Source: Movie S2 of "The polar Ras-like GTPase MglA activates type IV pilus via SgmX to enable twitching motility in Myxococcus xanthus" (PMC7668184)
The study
The authors label the major pilin, PilA, of the rod-shaped soil bacterium M. xanthus to follow type IV pili on single living cells, and use genetics and microscopy to ask how the activity of these pili is controlled in space during movement.

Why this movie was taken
It is part of the basic description of labelled pili in cells without motility mutations. The strain is RM384: wild-type DZ2 that keeps its normal PilA and also makes a cysteine variant, PilA D71C. Alexa Fluor 488 dye, added from outside, binds the cysteine, so the signal (shown in grey) reports labelled pilin, in filaments or in the cell body. Cells are on carboxymethylcellulose-coated glass in a microfluidic channel, a surface that permits single-cell twitching. Single panel, TIRF microscopy, one frame every 2 s for 2 min; elapsed seconds are printed at the bottom. Scale bar 2 µm.

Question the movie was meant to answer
Where on the cell are labelled pilus filaments seen, and how do they and the cell behave over time?

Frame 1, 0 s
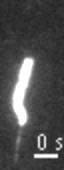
This single *M. xanthus* rod pulls itself over surfaces with type IV pili, thin filaments of thousands of PilA subunits. A machine spanning both membranes builds them at a pole: the ATPase PilB adds pilins from an inner-membrane pool, and PilT drives their return to it. A pilus that extends, sticks and retracts hauls the cell forward, as known from earlier work. In this species, the polarity regulators MglA and MglB normally keep pili active at the leading pole, and a reversal switches which pole leads. The dye reports D71C pilin, which is mixed with unlabelled wild-type PilA, so a filament may look fainter than its true pilin content. The movie will test which pole carries pili, and whether filament shortening coincides with cell displacement.

At the start, the cell has at least one pilus out at one pole only: a faint, nearly straight filament of about 3 µm, half the length of the roughly 6 µm cell. It could be several pili lying together. The opposite pole shows none, although pili outside the shallow TIRF layer would be missed. The intense body signal probably reflects labelled pilin held in the envelope. The piliated pole is presumably leading, but one frame cannot show movement, attachment or tension.

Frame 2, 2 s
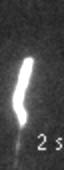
The pilus seems to be growing while the cell stays in place. The filament is still at the same single pole, but its visible end now lies roughly 0.4 µm farther out, close to the edge of the field, and a brighter stretch along it sits farther from the pole by a similar amount. Pilins are known to be added at the base, so PilB-driven assembly would push the whole filament outward and carry an unevenly labelled patch with it, which fits this pattern. The implied rate, about 0.2 µm/s, is tentative: the filament is faint, and a free end settling into the TIRF layer could also look like growth.

The opposite pole has not advanced, and the piliated pole has shifted little if at all. The cell therefore shows no sign of being hauled by retraction yet, and whether the tip has attached remains unknown.

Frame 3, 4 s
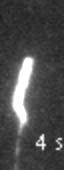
The pilus appears to be still extending, and the cell is not yet being pulled. The brighter stretch along the filament has moved another 0.3–0.5 µm or so away from the pole, and the filament now runs out of the field. A second outward step in the same direction, at a similar rate, strengthens the case for pilin addition at the base over a free end merely settling into the TIRF layer. From here the tip is out of view, so total length and attachment cannot be read directly.

The first micrometre or less next to the pole has also brightened. This could be newly assembled pilus richer in labelled D71C pilin, or a second, short pilus emerging beside the first; one frame cannot separate these.

The opposite pole stays bare and in place. The piliated end shows no forward advance, and its bend looks slightly sharper, so nothing suggests a retracting pilus is hauling the cell.

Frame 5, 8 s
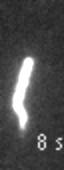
The pilus has apparently switched from extension to retraction, with little sign that it pulled the cell. The filament ran at least 4 µm out at 4 s, but only about 1.8 µm is visible at 6 s and a stub of about 0.7 µm at 8 s. The later loss, roughly 0.5 µm/s, fits PilT-driven return of pilins to the membrane. The first loss is faster. If the brighter patch on the filament at 6 s is the one followed earlier, it came back only about 0.7 µm in 2 s while far more filament vanished beyond it, so breakage or distal filament leaving the TIRF layer probably contributed.

The piliated end tapers along the filament, and its brightest part lies about 0.2–0.3 µm farther out than at 4 s, yet its fainter outer edge has hardly moved and the bend and the opposite pole have stayed put. The tip of the cell may have been drawn forward slightly, or settled onto the glass, or a short dense pilus may lie against it. Whichever holds, the pilus shortened far more than the pole advanced, so most of the retraction probably carried little load, its tip free or slipping.

A wisp beyond the opposite pole is too faint and brief to call a pilus.

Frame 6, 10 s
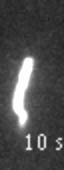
The piliated pole has lost its last resolvable pilus, and its tapered tip has drawn back. The 0.7 µm stub is gone, leaving only a diffuse glow, which fits retraction being completed, although a short pilus could be hidden in the glare of the body or sit outside the TIRF layer. The bright tip now ends about 0.2 µm nearer the cell body, undoing most of the small shift seen at 8 s, while the opposite pole has stayed put. No net translocation has therefore occurred, and nothing yet shows that this pole leads.

The front may have been drawn forward slightly under tension and sprung back when the pilus let go. Equally, the tip may have lifted off the glass, or the taper was partly a short pilus or bundle that has now retracted. The bend is very slightly gentler than at 8 s but back to its size at the start, so it does not decide between these. No pilus is resolved at the opposite pole.

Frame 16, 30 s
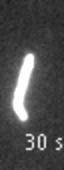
The cell has put out a second long pilus at the same pole and lost it again, while the cell itself has begun to creep the other way. A filament of at least 1.8 µm is out by 16 s, reaches about 3 µm at 18 s and about 3.7 µm at 20 s; a brighter spot near its far end moves out by about 0.45 µm in the last 2 s. That rate, about 0.2 µm/s, matches the first extension and suits PilB-driven assembly at the base. Part of the filament lies behind the printed clock. By 22 s only a possible short wisp remains, and no pilus is resolved from 24 to 30 s. The machine at this pole can therefore rebuild pili, presumably from recycled pilin.

Losing that length within 2 s implies nearly 2 µm/s if it was all retraction, so breakage or the pilus swinging out of the TIRF layer may contribute. The pole did not move as the filament vanished, so the pilus probably pulled little load.

The opposite, bare pole has advanced about 0.3 µm since 10 s, starting while the second pilus was still out, and the piliated end has drawn in and become blunt. The slight straightening of the bend is too small to explain this. The cell may be slipping backward, or it may be starting to reverse; at about 0.015 µm/s, one cannot yet tell. Piliation alone therefore does not show that the first pole was leading.

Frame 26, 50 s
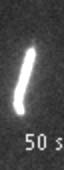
The cell has reversed its polarity: it now makes real net progress, about 0.5–0.6 µm, with the formerly bare pole in front and the pole that carried the long pili trailing. Both poles shift by a similar amount, so the whole body has moved. The advance is slow at first, then more than half of it falls between about 42 and 50 s, at roughly 0.04 µm/s. The bend stays nearly fixed on the glass at first while the segment behind it shortens, so the trailing end is being drawn around the corner.

A short, slanting wisp appears at the new leading pole at 44 s and is nearly gone by 46 s, and a different faint one points forward at 48–50 s. These are probably short pili, so pilus assembly has probably moved to this pole as well. In this species a reversal is known to switch MglA, SgmX and PilB to the new leading pole and to allow pili only there (PMC7519303); none of these proteins is visible here.

Retraction of attached pili, some too faint to resolve, could supply the pull. However, this strain is wild type for motility, and the slow, steady creep would also suit the Agl–Glt gliding machinery. The trailing pole shows no pilus.

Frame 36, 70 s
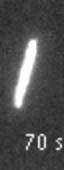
The cell keeps travelling with the new leading pole in front, so its polarity has held since the switch. Both poles advance about 0.6 µm in 20 s, a nearly even 0.03 µm/s that continues the creep seen before 50 s without clear pauses or recoil. The bend largely disappears as the rear segment is drawn around the corner and into line with the front, with little change in cell length. This is movement of the whole cell, not stretching, and the rear is no longer stuck.

No long pilus is resolved at either pole during this run. The two long pili seen earlier were on the pole that now trails, and they vanished without lasting movement toward it. Visible long filaments are therefore not needed for displacement here. Short, attached pili hidden in the body's glare could be sharing the load and pulling steadily. Equally, the speed matches that of pilus-less cells gliding on agar, 2.3 ± 1.3 µm/min or about 0.04 µm/s (PMC11444678), so Agl–Glt gliding could drive it, though this coating was chosen to permit twitching; the movie cannot separate the two.

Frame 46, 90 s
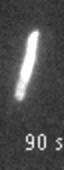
The cell keeps moving toward the same leading pole, with both poles about 0.7 µm farther along. The average of roughly 0.035 µm/s continues the earlier creep, and there is no further reversal.

Short filaments now show at the leading pole. One of about 0.5 µm slants forward at 76 s and is only a small cap by 78 s; another about 0.6 µm long points forward at 84 s, and a shorter one slants to one side at 86 s. By 88–90 s the filament is gone and the cell tip tapers toward that side. This could be a short pilus retracting under load and steering the front, so short pili may share the pull. A pilus lying against the tip would look similar.

The rear 1.5–2 µm has dimmed on and off since 80 s. It has probably lifted slightly within the steep TIRF illumination, since loss of pilin would not recover within seconds. Continued advance with a loosened rear suits pulling from the front, but Agl–Glt gliding along the attached portion remains possible. The trailing pole still shows no clear pilus.

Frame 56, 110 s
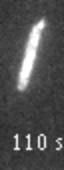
The cell is still advancing behind the same leading pole, which now puts out one short pilus after another in changing directions. One slants forward at 92 s and another points ahead at 94 s; at 96 s a sideways filament stands beside a forward stub; at 100 s a filament of about 0.8 µm points sideways and is only a diffuse stub by 102 s. Another appears on a forward slant at 104 s, is about 0.8 µm long at 106 s and is shorter at 108 s. Each lasts only a few seconds, as expected for repeated assembly and retraction, though pili swinging out of the TIRF layer would also vanish.

By 110 s a bright, narrow tip of about 0.5 µm lies along the line of the 106 s filament. The leading edge moved about 0.25 µm in the last 2 s and the rear about 0.15 µm, more than usual. An attached pilus may be retracting under load and bending the front toward its anchor, but a dense bundle of pili against the tip would look similar.

The trailing pole has followed by about 0.9 µm over 20 s, roughly 0.04 µm/s, without resolvable pili. Its progress is fairly even and does not generally speed up when a filament shortens, so hidden pili or steady gliding may contribute. The rear remains dimmer than before 80 s while the whole cell slowly fades, so lifting from the glass is still only a guess.

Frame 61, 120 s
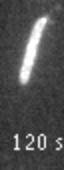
The cell continues behind the same leading pole, which now runs at least two pili in different phases. A forward pilus lengthens from a short stub at 114 s to about 0.8 µm at 116 s and 1.4 µm at 120 s, a bright patch on it moving steadily outward. Its roughly 0.2 µm/s matches the earlier extensions and suits PilB-driven assembly. A second, more sideways filament lengthens between 114 and 116 s to about 1 µm, then is roughly half that and fading by 118–120 s, probably through retraction. One pole can therefore apparently hold separate machines that switch between PilB and PilT independently.

The rear advances about 0.5 µm as the front body swings into the line of the earlier kink, leaving a smooth curve. The leading edge gains only about 0.3 µm, so the bright outline ends a few per cent shorter at most. A rigid rod should not shrink, so part of the narrow tip at 110 s was probably pilus rather than cell. The trailing pole remains bare, without another reversal; Agl–Glt gliding is still not excluded.

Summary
PilB assembles PilA into polar pili and PilT retracts them; MglA and SgmX promote pili at the leading pole and MglB blocks them at the lagging pole (PMC7519303). In this movie the piliated pole switches. The first pole had a pilus that grew at about 0.2 µm/s (0–4 s) and was lost by 10 s, then a second that was out by 16 s, reached about 3.7 µm at 20 s and was gone by 22–24 s. Neither gave lasting displacement toward that pole.

From about 12–20 s the opposite, bare pole began to creep outward at about 0.01–0.02 µm/s, and from roughly 35–42 s the cell ran steadily that way. Short pili appeared at this new leading pole faintly at 44–50 s, at 76 s, and repeatedly from 84 s, while the old piliated pole trailed without resolved pili. The cell moved about 3.6 µm in all, at roughly 0.03–0.04 µm/s once under way. At 116–120 s one pilus grew while another shortened. Pilus activity thus switched poles as the cell reversed polarity, although movement toward the first pole was never secure.

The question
Labelled filaments appear at the poles, clearly at only one at a time: the first pole at 0–8 and 16–20 s, and the opposite pole faintly at 44–50 s and more clearly at 76, 84–86, 92–108 and 112–120 s. They lengthen, shorten and disappear within seconds, as expected for extension and retraction. The cell stays nearly in place during the early long pili, then travels toward the newly piliated pole.

Cause remains open. Tip attachment is not visible, filaments can leave the TIRF layer, body glare hides short ones, and Agl–Glt gliding is intact. One cell cannot show how general this is, though another cell of this strain in the same study also switches its bright polar pilin signal from one pole to the other as it stops and turns back.

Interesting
1. Creep in the new direction began while the second long pilus was still out at the old pole, and the first pilus resolved at the new pole came only at about 44 s. Gliding or hidden pili may have started the movement before pilus activity switched. The switch is fairly certain; the order is less so, since the early creep is slow and short pili are hidden by glare. Tagged MglA or MglB imaged with labelled pili, and gliding mutants, would test this.

2. Long pili vanished with little displacement, whereas smooth travel coincided with few, short pili, and filament shortening did not generally coincide with faster steps. The speed equals that of gliding cells without pili (about 0.04 µm/s; PMC11444678), and another cell of this strain with visible front pili travels several times faster, about 0.1–0.2 µm/s. Gliding may therefore drive this run, or short attached pili may pull steadily. Confidence is moderate for the pattern and low for cause. Compare *pilT* and *aglQ* mutants, with traction measurements.

3. At 116–120 s two filaments at one pole seemed to be in opposite phases, and the front swung along an earlier pilus line (110–120 s). Machines may switch motors independently, and pili may steer the cell. Confidence is low to moderate. Faster imaging with tagged PilB and PilT would test the first; correlating pilus angle with turning across many cells would test the second.

